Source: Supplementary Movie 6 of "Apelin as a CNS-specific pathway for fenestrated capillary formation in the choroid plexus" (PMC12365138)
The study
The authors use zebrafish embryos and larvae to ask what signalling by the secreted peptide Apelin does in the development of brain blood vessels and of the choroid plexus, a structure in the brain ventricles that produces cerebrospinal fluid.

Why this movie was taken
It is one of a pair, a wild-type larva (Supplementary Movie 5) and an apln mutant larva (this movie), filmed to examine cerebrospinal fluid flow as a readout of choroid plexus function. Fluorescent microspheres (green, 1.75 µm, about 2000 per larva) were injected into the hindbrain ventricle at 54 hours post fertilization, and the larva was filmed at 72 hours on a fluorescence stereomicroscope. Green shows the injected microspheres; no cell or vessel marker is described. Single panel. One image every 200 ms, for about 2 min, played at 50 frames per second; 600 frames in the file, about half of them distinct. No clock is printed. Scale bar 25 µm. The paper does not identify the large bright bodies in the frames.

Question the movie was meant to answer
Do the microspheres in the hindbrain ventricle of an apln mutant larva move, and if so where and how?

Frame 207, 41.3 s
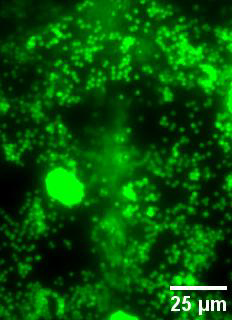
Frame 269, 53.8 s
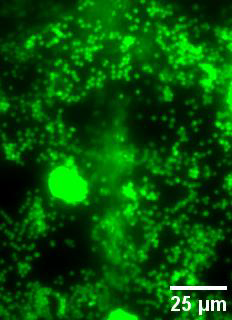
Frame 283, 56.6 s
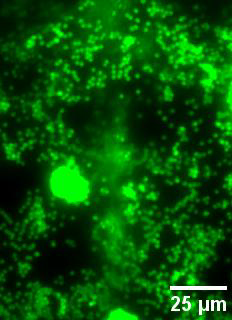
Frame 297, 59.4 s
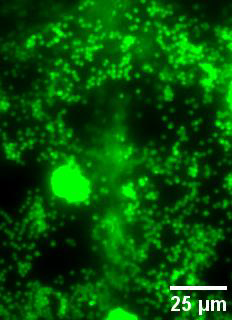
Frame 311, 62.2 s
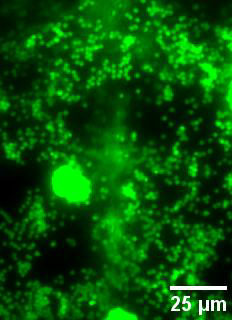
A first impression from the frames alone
The oval body changes from a smooth outline to a crown of bead-sized knobs as it advances. At the start the outline is smooth. From roughly 30-40 s it contacts a neighbouring bead clump, keeps it, and carries it along. By 100-120 s several prongs about the width of a bead project from it. Beads are therefore probably being collected on contact, by stickiness or by a phagocyte. Microspheres are known to be taken up by macrophages in other settings. The prongs could instead be protrusions, but their bead-like size and the carried clump favour attached beads. If cells clear tracer this quickly, the number of free beads is not a clean readout of fluid flow.

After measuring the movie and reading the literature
Bright body overtakes beads, tows one clump
A large glowing body creeping through a mutant fish brain ventricle does gain a bead-sized knobbly outline, but of six bead objects followed beside it only one small clump appears to be carried, while the other five stay roughly where they were as the body reaches or passes them.

What cannot be tested comes first: this movie has no cell marker, no depth and a saturated body, so whether the body is a cell, and whether beads stick to it or enter it, is inference.

What is seen: in one apln mutant larva an oval body about 16 by 13 um creeps about 11 um right and 4 um up, while the median bead shifts about 2.7 um each way. Its outline becomes knobbly, as the first reader says: roughness rises from 0.57 to 1.25-1.45 px, and knob counts rise at every threshold tried.

The reader took the knobs as collected beads. Of six bead objects followed beside the body, five were not carried. Over frames 301-590 the body moved 13.3 px right and these moved 4-5 px by patch matching, with nearby background beads at about 3. They become knobs because the body reaches or passes them and its clipped, brightening halo fuses with them. So the reader's refuting condition holds for most of the crown. A seventh prong could not be traced.

One clump of the six does seem to be carried. Before contact it is a separate spot that moves 4 px toward the body, against the drift (frames 51-151). In four 100-frame windows from frame 281 to 501, patches outside the rim match body motion (0.74-0.87) and not field motion (-0.39 to 0.17). Several checks weaken this. The point tracker I first used follows bare rim as well (14 of 18 null seeds), so I dropped it as proof. Some knob-free rim patches also prefer body motion. After frame 451 the clump fits both motions about equally, and it cannot be matched reliably from first contact to the end. Towing for tens of seconds is therefore likely, about 70%, not certain.

The wild-type movie gives no repeat (0 of 1): its body and beads drift together (+16 and about +17 px), and it is cut by the frame edge.

A bead-laden phagocyte is the likeliest identity (about 65%); a passive sticky aggregate remains possible. The paper states only that microspheres move in both genotypes and infers intact flow; text, legends and review file do not mention bodies or uptake. Macrophages engulfing injected microbes in this ventricle are known (PMC7390642). One clump among some 450 detected bead spots does not support the claim that cells clear tracer quickly enough to spoil the assay.

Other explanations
(a) All knobs are collected beads (first reader): about 5%; 5 of 6 objects do not travel with the body.
(b) Nothing is carried; all knobs are bystanders at another depth (the reader's refutation): about 20%. For: 5 of 6 objects, lag of A after frame 451, the rim nulls. Against: A does not fit field motion in any of four 100-frame windows up to frame 501.
(c) Thin cell protrusions explain the knobs: about 5% for most, since the tracked knobs were beads visible beforehand; an unlabelled protrusion pulling clump A is not excluded.
(d) Focus or glare only: about 5%; contributes by fusing beads to the rim, but does not make them.
(e) The body is a passive sticky aggregate or debris: about 25-30% for identity; its motion relative to nearby beads and the other body's different direction speak against, depth-dependent flow would allow it.

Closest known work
Nearest opened: PMC7390642 (passages read): marked macrophages are recruited to the zebrafish hindbrain ventricle and engulf injected Toxoplasma on time-lapse. Same compartment and age; living cargo, frames minutes apart. Also opened in passages: PMC4631785 (phagocytes cluster round fungal spores there), PMC4992281 (phagocytes migrate to pneumococci there), PMC7758622 (mouse intraventricular and epiplexus macrophages, no beads). Abstracts only: PMC3994969, PMC7990916 (macrophage-like lines and polystyrene beads), PMC3350447, PMC3848805, PMC4915066 (CSF flow). Left as new: at most one inert-bead clump towed by one unidentified body.

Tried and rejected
Point tracking as proof of carriage: rejected after the rim-seed null. It still shows bystanders, because a tracker biased to follow the rim nonetheless stayed with stationary beads. Core-masked patch matching without halo removal gave mixed results after frame 451 and was replaced by rim-excluded, halo-subtracted matching with nulls. A first version of the patch test returned no output. Phase correlation of Movie 5 under-read the drift compared with bead tracks. Area gain not used: halo inflates it. Duplicate frames cannot be identified after compression, so speeds could be up to twice as high.

